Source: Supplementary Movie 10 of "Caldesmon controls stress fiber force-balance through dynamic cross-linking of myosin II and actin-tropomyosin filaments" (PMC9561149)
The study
The authors knock out Caldesmon, a protein that binds actin and myosin II, in human osteosarcoma U2OS cells by CRISPR/Cas9. They test what it does in stress fibers, the contractile bundles of actin and myosin II in non-muscle cells.

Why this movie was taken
It is the second of two example movies of Caldesmon-knockout cells (with Movie 9), to be compared with a wild-type cell (Movie 8). It is a single-panel, zoomed-in view of a living knockout cell on fibronectin-coated glass, plated 2 h before imaging. GFP-NM-IIA (green) reports non-muscle myosin IIA; RFP-actin (red) reports actin; overlap looks yellow. Zeiss LSM 880 Airyscan confocal. The stated timing is one image every 10 s for 30 min, but this file has only 60 frames and no printed clock, so the time per frame is uncertain. Scale bar 5 µm.

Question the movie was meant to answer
How is myosin IIA distributed along the actin bundles, and how does it move over time, in a cell without Caldesmon?

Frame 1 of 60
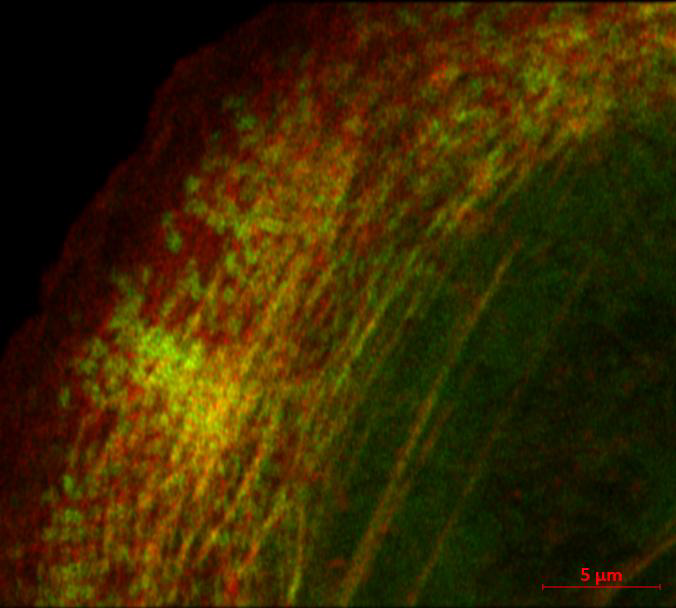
This is the edge of a spreading U2OS cell lacking Caldesmon, where contractile bundles are built from actin filaments and myosin IIA. In U2OS and similar cells, actin polymerizes at the front and flows inward. Myosin IIA assembles behind it into bipolar filaments about 0.3 µm long, which multiply, align into stacks and draw the actin into transverse arcs; arcs can then fuse into thicker stress fibers. Caldesmon binds both actin and myosin II, so it could help hold or space myosin along a bundle. The movie tests how myosin is arranged and moves without it.

The cell already shows this front-to-rear order. The outermost few micrometres contain actin with little myosin IIA, as expected of a protrusive margin. Just behind, myosin appears as separate puncta and small clusters, probably young filaments or short stacks, which crowd into one dense, irregular patch overlapping actin. Further inward both proteins share thin, roughly parallel bundles, and a few isolated fibers run beneath the cell interior. Some myosin near the margin forms short rows, but much of it lacks the regular banding of mature stress fibers. One frame cannot show whether that reflects Caldesmon loss, the zone's immaturity or overlapping bundles, nor which way anything moves.

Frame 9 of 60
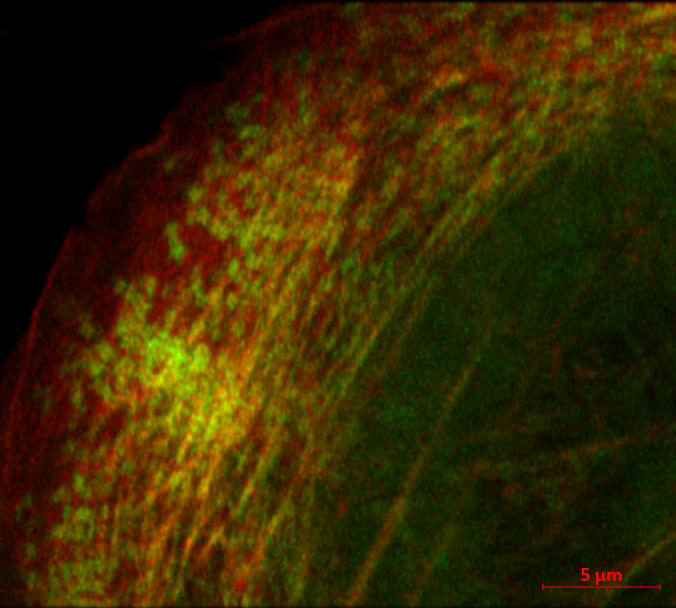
The cell's young actomyosin flows inward as one connected sheet, while its margin fluctuates in front of it. Myosin IIA clusters, including the doublet near the front and the ring-like core of the patch, keep their shapes and move 0.3–0.5 µm toward the interior. Actin moves with them to within about 0.1 µm, so myosin is carried by the network rather than visibly sliding over it. The paths are not parallel: clusters on either side of the dense patch veer toward it, so the network shortens along the arcs, probably through myosin contraction. Clear lengthening into ordered stacks is not seen.

At the top of the view the lamellipodium pulls back by about a micrometre, leaving a thin actin-rich spike that is probably a retraction fiber. Beside the patch the margin protrudes briefly and returns, gathering actin into a thin rim, probably a ruffle or an edge bundle.

Deeper in, the long isolated fiber fades at its upper end and drifts inward by about half a micrometre. Its myosin weakens markedly while its actin persists, so it may be shedding myosin; a small focal shift could contribute. Without the wild-type cell, none of this can yet be assigned to Caldesmon loss.

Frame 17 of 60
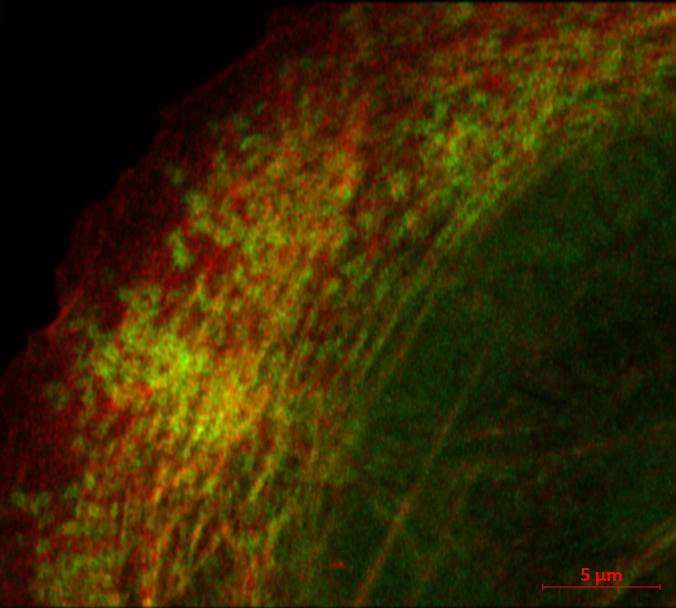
The cell front now cycles between withdrawal and renewed protrusion, while the myosin network behind it rearranges slowly. The actin rim beside the dense patch moves inward by up to about a micrometre and shrinks to a short strip, and fainter, myosin-poor actin sheets then extend on both sides of it. This fits a folded or contracting edge bypassed by fresh actin polymerization. Nearer the top, the pointed edge shifts along the margin toward the patch as thin lamellipodium fills in behind it, so it was probably a corner of protruding sheet rather than the retraction fiber I proposed.

The frontal myosin doublet stays intact and drifts inward about 0.4 µm, supporting slow retrograde flow. The patch loses its ring-like core, while another irregular myosin IIA cluster gradually brightens among the inner arcs. Myosin may be assembling or gathering there, though a focus change could contribute. It still forms blotchy clusters rather than long, regularly spaced stacks.

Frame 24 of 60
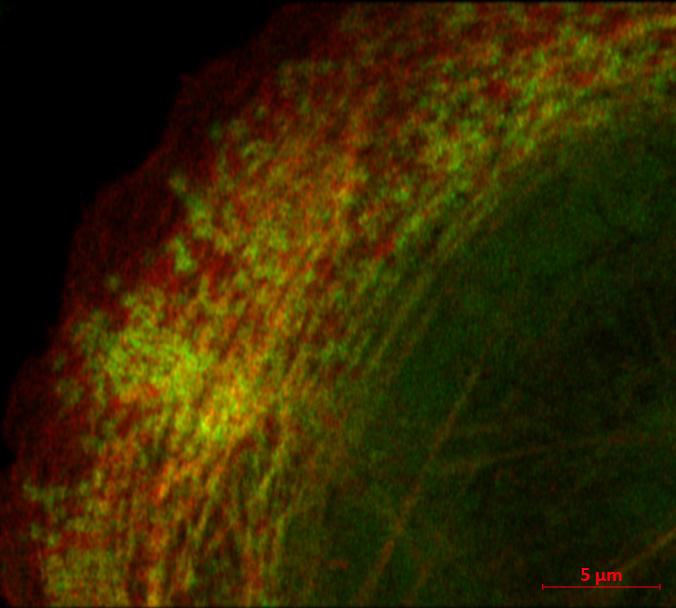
The cell keeps drawing its myosin toward the dense patch from both sides while protrusion shifts along its edge. The frontal doublet moves about a quarter micrometre, mostly along the margin toward the patch. At the lower front, two myosin IIA puncta move inward by about half a micrometre and come to look like one short bar, perhaps neighbouring filaments joining or aligning. The distance between doublet and lower front has shrunk from 12.8 µm at the start to about 11.2 µm, so the arcs are shortening along their length as they flow. A small punctum also appears ahead of the patch, possibly a newly assembled filament.

Near the top the lamellipodium advances by half a micrometre or more, but farther down, past the patch, the edge pulls back by a similar amount. The actin rim between them fades as the notch it lined opens out, fitting a transient ruffle or edge bundle better than a stable stress fiber.

Despite the converging flow, the patch becomes more mesh-like and slightly dimmer, so some of its myosin is probably being lost or dispersed. Below the patch, gaps open between bundles, probably as they separate or coalesce. The long interior fiber keeps its actin, with weaker myosin, which argues against rapid disassembly.

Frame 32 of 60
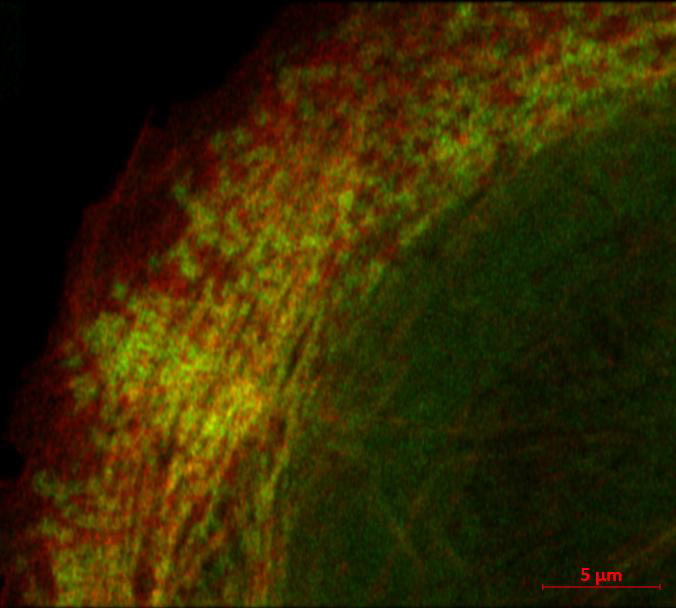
The cell's inner contractile network is now the part changing fastest. Behind the patch, the innermost thin arcs fade over many frames, and the inner border of textured myosin beside the patch shifts about 2 µm toward the edge. The long interior fiber keeps drifting inward while its actin and myosin contrast both fall by roughly 40%. Diffuse myosin IIA in the interior does not rise. Disassembly is plausible, because the fading is gradual, oblique actin fibers in the same area stay visible and the bundled zone stays about as sharp; a local lift of the cortex out of focus remains possible. Along the new inner border, wavy bundles align into straighter, more continuous ones, probably drawn taut or coalescing.

At the front, the upper margin withdraws by just under a micrometre, while the neighbouring stretch advances by about the same amount and gains an actin rim ending in a spike. The rim is myosin-poor, so it is probably built by actin assembly or folding rather than by local contraction.

The frontal doublet moves inward by about 0.3 µm and the lower-front bar by about half a micrometre, both closing on the patch. The patch's inner part overlaps actin more closely, yet its myosin remains mesh-like, without clear long stacks.

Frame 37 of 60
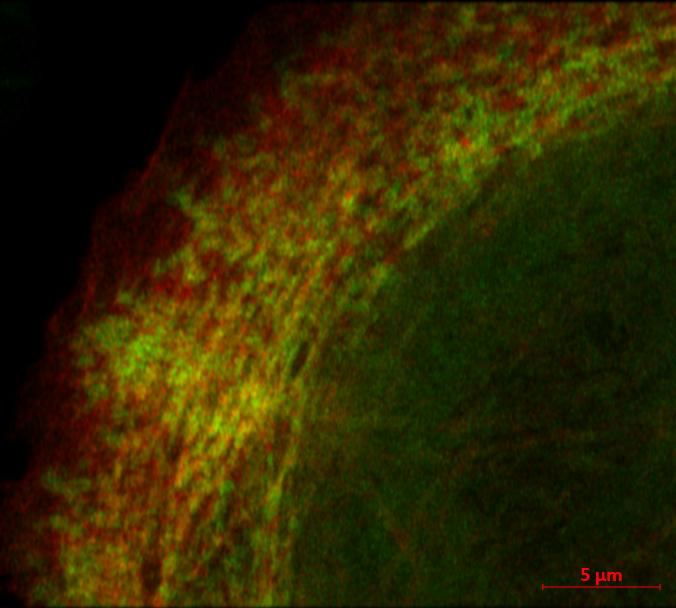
The cell's inward flow quickens while its edge reverses at the upper end. In only five frames the frontal doublet moves about 0.3 µm and the lower-front myosin bar about half a micrometre, both closing on the dense patch. Over the whole band the rate per frame is roughly half as high again as in the preceding intervals. Actin moves with the myosin, so the whole network is being drawn in faster, probably by stronger contraction or weaker resistance at the front. The patch stays mesh-like, and its original core dims as it moves inward.

At the upper end the lamellipodium advances by up to a micrometre while the adjoining rimmed stretch draws in by a similar amount. The spike ending the rim shifts roughly 2 µm along the margin, away from the patch. A spike that travels like this is probably a moving corner or fold of the actin sheet rather than a fixed adhesion-bound bundle, and myosin IIA remains scarce in the rim.

Along the inner border, two bundles beside the patch now converge at both ends of a narrow slit, perhaps zipping together or being pulled into alignment. Toward the upper interior, myosin IIA lies in more continuous parallel streaks, consistent with arcs coalescing. The long interior fiber keeps faint actin but almost no detectable myosin.

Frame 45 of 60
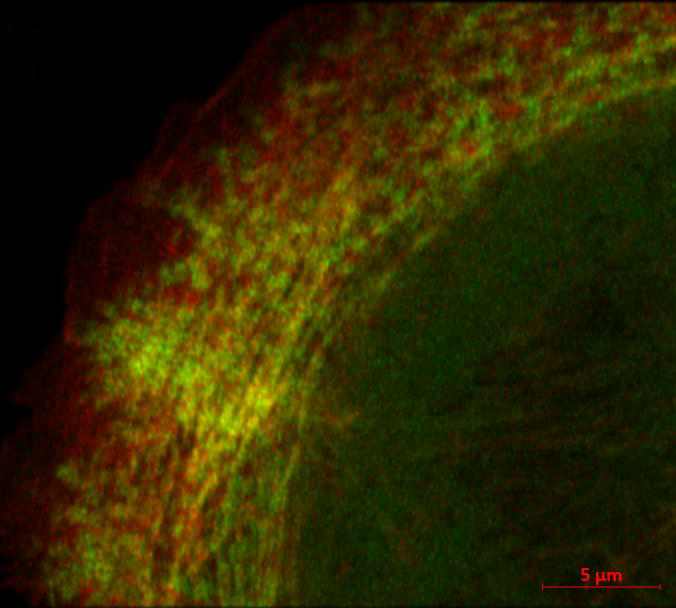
The cell now pulls its front together more strongly. The frontal doublet and the lower-front bar move inward by about 0.5 and 0.8 µm, on paths that meet at the dense patch, and the distance between them falls to about 9.6 µm. The network along the front is thus shortening while it flows. The lower-front bar loses its bar shape, so the apparent joining of its puncta was not lasting. The patch brightens again, with a compact core in its outer part and clearer parallel streaks on its inner side. Alignment therefore continues without Caldesmon, though regular myosin stacks remain unclear.

The upper margin withdraws by up to about a micrometre, while the myosin-poor lamellipodium ahead of the doublet advances by a little less, as does the lower front. Between these sheets, the edge beside the patch draws in by up to 0.7 µm, and a short actin-rich spot appears at this notch late in the interval. Inward pull by the myosin behind it or a fold between the sheets could explain it.

The inner bundles close most of their slit by shortly after mid-interval, supporting local zipping or alignment. A short actin spur, poor in myosin, projects from the patch's inner tip toward the cell body, in line with thin interior fibers; it could anchor or transmit the converging pull.

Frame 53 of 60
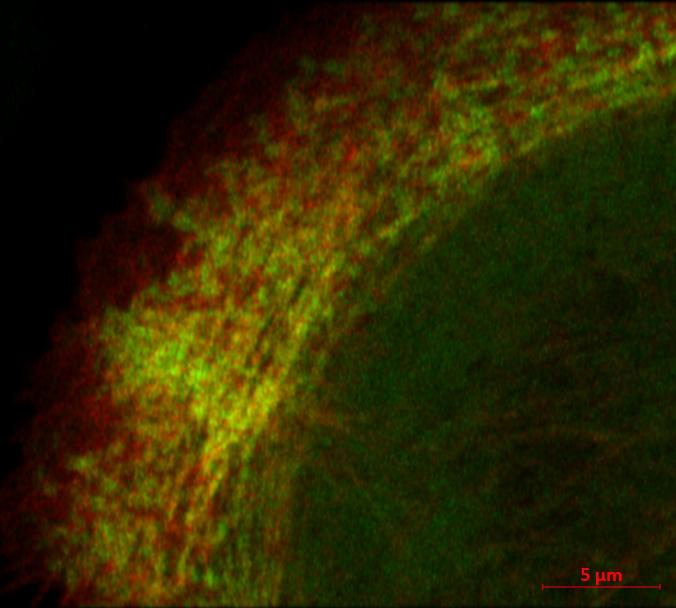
The cell keeps gathering its front toward the myosin-rich patch, and the converging flow grows stronger. The patch's front moves inward by roughly 0.6–0.7 µm and the lower-front cluster by about 0.8 µm, while material above and below the patch approaches it along the arcs. Actin and myosin again move together. The patch's bright zone nevertheless stays nearly in place, so myosin is passing through it: clusters enter from the front as older material moves on into the inner bundles.

The lamellipodium ahead of the frontal doublet gives up as much as a micrometre. Thin actin sheet fills the notch beside the patch, and the margin higher up holds or advances slightly as its rim and corner disappear. That filling favours a fold between sheets over a lasting restraint by myosin.

A myosin IIA punctum brightens and persists just ahead of the doublet, close to the receding edge, probably a new or growing filament cluster. By the end of the interval it and the doublet line up as a streak toward a small corner in the edge.

Beside the patch, the inner bundles form a more compact, myosin-rich band, although dark gaps remain between neighbouring bundles, so coalescence is incomplete. Regularly spaced myosin stacks are still not evident.

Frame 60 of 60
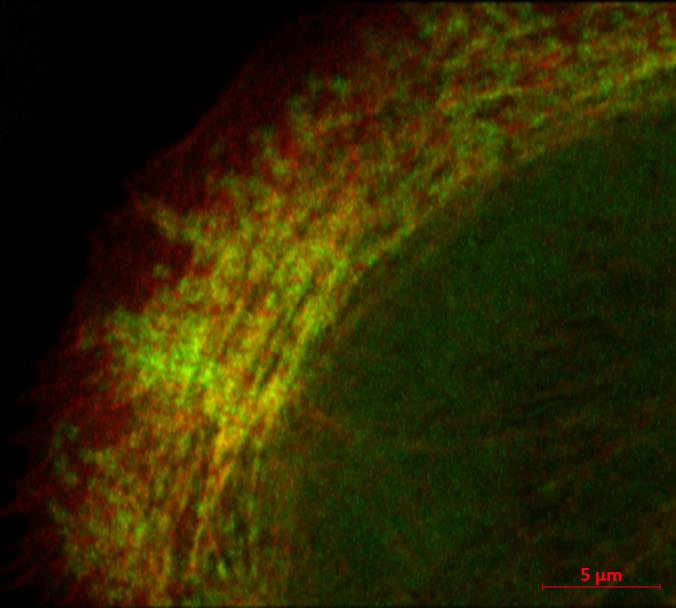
The cell ends the movie with its actomyosin flowing and converging at its fastest. The flow is now about twice as fast per frame as in the first intervals. The frontal doublet and lower-front cluster, 12.8 µm apart at the start, are 8 µm apart, a shortening of more than a third along the front. The patch's front and bright core move inward by a little over half a micrometre, and its core brightens, so myosin now seems to arrive faster than it leaves.

The upper margin withdraws by about half a micrometre and straightens into an actin-rich edge, and the edge beside the patch draws in similarly. Small spikes, either filopodia or retraction fibers, stand out along the lower front. New myosin IIA puncta appear and persist in the myosin-poor zone ahead of the patch and at the lower front, probably newly assembled filaments. The streak made by the frontal punctum and doublet persists, its tip at a corner that sharpens into a spike, perhaps aligned along actin anchored there.

Behind the patch, actin and myosin sort into straighter parallel bundles with clearer gaps, bending around the actin spur at its inner tip. Without Caldesmon, myosin thus still assembles, flows inward and joins bundles, but gathers unevenly at the patch and remains blotchy, without clear regular stacks.

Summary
This spreading U2OS cell runs a front-to-rear assembly line for contractile bundles: actin-rich, myosin-poor lamellipodium at the edge, myosin IIA clusters behind it, and parallel actomyosin bundles further in. Sixty frames span 10 min at 10 s per frame, or 30 min if the stated duration is right, so I use frame numbers.

Throughout, actin and myosin flowed inward together, each trackable cluster keeping its shape. The flow averaged about 0.04 µm per frame and roughly doubled between the first and last intervals. It converged on one dense myosin patch: clusters at the front on either side of it, 12.8 µm apart at frame 1, were 8 µm apart at frame 60. The edge alternated between protrusion and withdrawal, with travelling corners, but withdrew by 1–2 µm overall. Innermost arcs and a long interior fiber faded gradually, the fiber losing myosin before actin. From frame 32 bundles along the inner border straightened into a compact, myosin-rich band. New puncta appeared near the front late (frames 48–60).

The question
The movie answers much of it. Without Caldesmon, myosin IIA forms separate puncta near the front, one irregular patch behind them, and more continuous streaks along the inner bundles (frames 45, 60). Short rows appear, but clear, regularly spaced stacks do not. Myosin moves inward 0.2–0.9 µm per interval and also sideways along the arcs, toward the patch. It moves with the actin, so this is network contraction rather than visible sliding of myosin over actin. Caldesmon is therefore not required for myosin assembly, inward flow or alignment. In the companion movies, the other knockout cell flows at about 0.03 µm per frame, and the wild-type cell at only about 0.01, with myosin spread more evenly between its bundles and no clear periodicity either. One cell of each kind, and an uncertain frame interval here, cannot show whether flow speed or convergence is abnormal.

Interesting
First, the patch's bright zone moves less than a micrometre, although the material inside it travels 2.5–3 µm inward. Myosin forming the core at frame 60 lay near the patch's outer margin at frame 1. The patch is thus a standing zone fed by converging flow, dimming until about frame 37 and brightening afterwards. High confidence in the throughput, low in what balances it. Photoconvert myosin IIA there and measure its residence time.

Second, the bundled zone narrows by a few micrometres, mostly because its inner arcs are lost, while diffuse interior myosin does not rise. Gradual loss of arcs, with the fiber losing myosin first, favours disassembly, but local focus change is a rival. Moderate confidence; z-stacks plus FRAP for soluble myosin would decide.

Third, the bundles bend around a myosin-poor actin spur at the patch's inner tip (frames 32–60), and a tapered myosin streak points to an edge corner (frames 53–60). Either may mark an anchored actin bundle that focuses the pull. Low confidence. Image paxillin alongside, and cut each with a laser to test for recoil.

